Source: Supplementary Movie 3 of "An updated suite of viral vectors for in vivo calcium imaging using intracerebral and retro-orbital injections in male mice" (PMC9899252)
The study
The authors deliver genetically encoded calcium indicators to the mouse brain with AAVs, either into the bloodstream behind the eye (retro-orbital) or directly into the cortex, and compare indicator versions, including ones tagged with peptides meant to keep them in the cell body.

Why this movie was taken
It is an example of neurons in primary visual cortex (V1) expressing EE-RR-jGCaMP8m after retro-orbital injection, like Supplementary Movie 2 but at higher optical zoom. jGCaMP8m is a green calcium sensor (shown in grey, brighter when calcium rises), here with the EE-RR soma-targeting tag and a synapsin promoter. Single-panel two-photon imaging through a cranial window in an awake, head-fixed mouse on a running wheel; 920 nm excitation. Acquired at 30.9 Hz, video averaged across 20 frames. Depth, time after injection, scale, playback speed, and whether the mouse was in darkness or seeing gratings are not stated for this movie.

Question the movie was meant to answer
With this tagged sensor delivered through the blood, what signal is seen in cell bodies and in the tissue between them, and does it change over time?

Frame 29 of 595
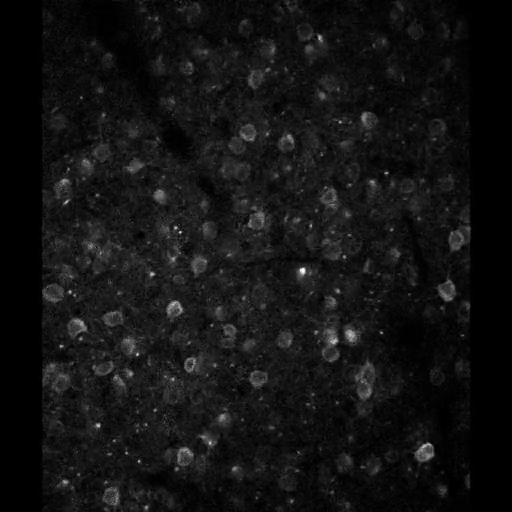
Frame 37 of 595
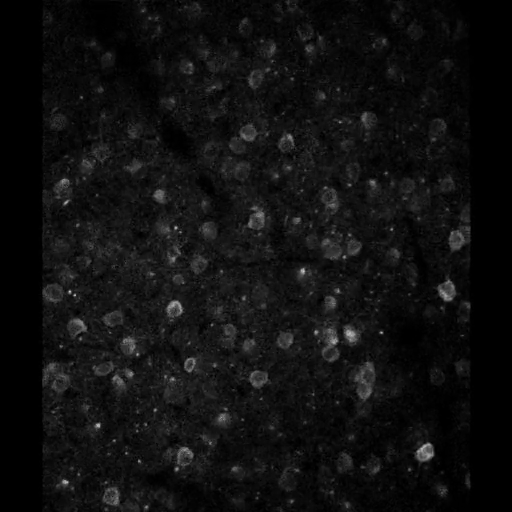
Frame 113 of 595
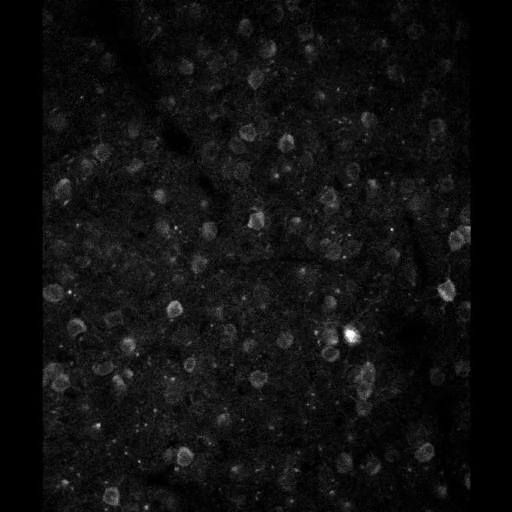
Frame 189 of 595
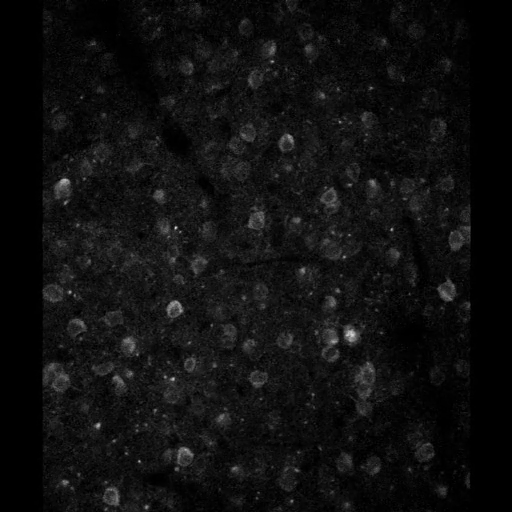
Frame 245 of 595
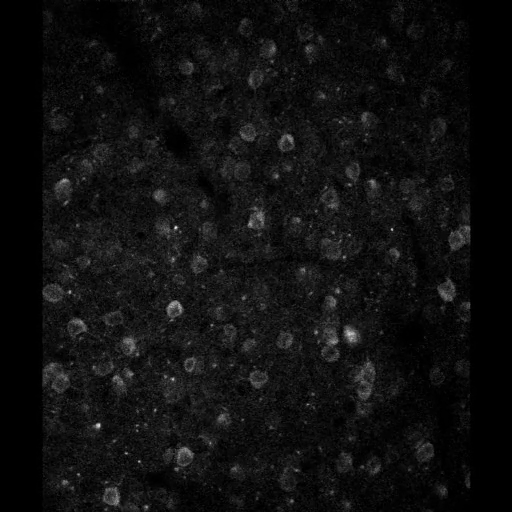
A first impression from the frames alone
Shared events recur about every 74 frames, suggesting a hidden clock such as repeated visual stimulation. The notes treated the group events as irregular. Listed in order they fall near frames 31, 101-107, 177, 251, 327, 400, 475 and 549, each within about 2-3 frames of a 74-frame spacing, with no position missed from the first event to the last. Sampled frames agree: the compact central spot is bright at 29-34, 102, 255, 323-327, 473-476 and 549, and dim at 51-85, 119-170, 204-221, 272-289 and 357-374. If a displayed frame is about 0.1 s (inferred from the averaging), the period is about 7 s. Inference: the mouse was probably seeing stimuli at fixed intervals, which the background leaves unstated. A slow intrinsic or arousal rhythm is possible but would probably be less regular. The members differ from beat to beat, as expected if orientation or direction changes per trial. The spacing was noticed afterwards, and the events at 327 and 400 are weaker.

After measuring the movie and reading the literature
Hidden three-stimulus clock drives the shared flashes
Whole-field flashes recur about every 74 frames, and different sets of cells answer in a three-way order that a second, separate recording repeats, so the mouse was very probably watching the paper's three drifting gratings, although the movie legend does not say so.

Two limits first. No stimulus log exists, so the cause is inferred; and the playback rate is unstated, so the period in seconds is unresolved.

The movie shows V1 neurons carrying a calcium sensor. The first reader saw group flashes about every 74 frames and guessed a visual stimulus. The spacing is real: 7 of 8 comb positions carry a clear peak in the field average, the one at 401 being weak. Three comparable flashes fall off the comb; the largest, at 420, accompanies loss of the imaged plane until about frame 495. On the field average alone the case is moderate (p=0.035, from the same data that suggested the comb), and folding prefers twice the period.

The deciding evidence is which cells answer. The eight beats sort into three groups, A B C B A C A B, ranking first of 280 possible groupings. Supplementary Movie 2, a wider field with the same sensor, has a clear peak at 8 of 8 of the same positions (p=0.015) and the same grouping again ranks first. Moving the windows by 10 frames destroys this in both movies, although in the main movie the order reappears at +25 frames, unexplained. Individually, 18 of 104 active regions in the main movie and 69 of 285 in Movie 2 favour this order, against 5 and 14 expected. The recordings are separate: their off-beat traces do not correlate. Four other movies lack the comb, and Movie 7 could not be opened.

The source paper describes three grating orientations, and Fig. S5A,B draw trials in exactly the order A B C B A C A. An internal rhythm would hardly produce this twice, so I commit to gratings in Movies 2 and 3.

Timing is weaker. The published cycle is 11 s, which makes the 20-frame average about 4.4 displayed frames wide. Of 221 clean isolated transients none is narrower than 4.4 frames; the floor is near 6, closer to the reader's 7 s cycle unless sensor decay and video compression widen them. Selected cells also respond for only about 10 frames. I therefore leave 7 to 11 s open.

The biology is known: the nearest opened papers are the source itself and PMC5519560, where gratings drive V1 neuropil across the field. All six main figures and Fig. S5 were viewed; none says these movies were stimulated, nor do the legends. What remains new is an annotation: neuropil brightening of 5-30% at the beats is probably visual drive, at least in part.

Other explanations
(1) Intrinsic, arousal or running rhythm as main cause: 0.03. Against: same phase and same order in two recordings, and the order drawn in Fig. S5. It may explain off-comb events and varying beat size; no running record exists to test it.
(2) A scheduled stimulus with another interval (about 7-8 s) but the same order: about 0.35 as a sub-case of the main explanation; the transient widths lean this way, the Methods against it.
(3) Codec or duplicated-frame artefact: 0.01. Jumps near 250 and 500 and a 4-frame cadence exist but cannot create cell-specific groups; Movie 1 of equal length lacks the comb.
(4) One recording shown at two zooms: rejected.
(5) Focus or motion: accounts for frames 412-495 and probably inflates the 420 event. Dropping the two disturbed beats leaves same-group r 0.25-0.48 against -0.05 to 0.32, so the groups overlap slightly.

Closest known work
PMC9899252 (source, opened): same protocol and trial order in Fig. S5, but in IC jGCaMP8s animals; its S5 shows no jGCaMP8m, and it does not say Movies 2 and 3 were stimulated. PMC5519560 (opened by passages): gratings in mouse V1 drive neuropil more reliably than adjacent cells, with high correlation across the field; same kind of shared response, different indicators (OGB, GCaMP6s). PMC6448874 (listing only): V1 orientation tuning to gratings. What is left as new is only the annotation of these two movies.

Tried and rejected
Period from the field mean alone: epoch folding favours 147.5 in main and 148 in Movie 2, twice the claimed period. Mean ROI autocorrelation: no peak at 74. Stimulus-off response 20 frames after each beat: not seen on average. My earlier claim that the narrowest transients favour 11 s: withdrawn after the isolated-event test (a check replaces). Time from noise autocorrelation: codec-broadened, not used. Order search over all periods in the other movies: no trustworthy match. Movie 4 at 68 frames: rhythm without the order, though only one starting point in the sequence was tested.

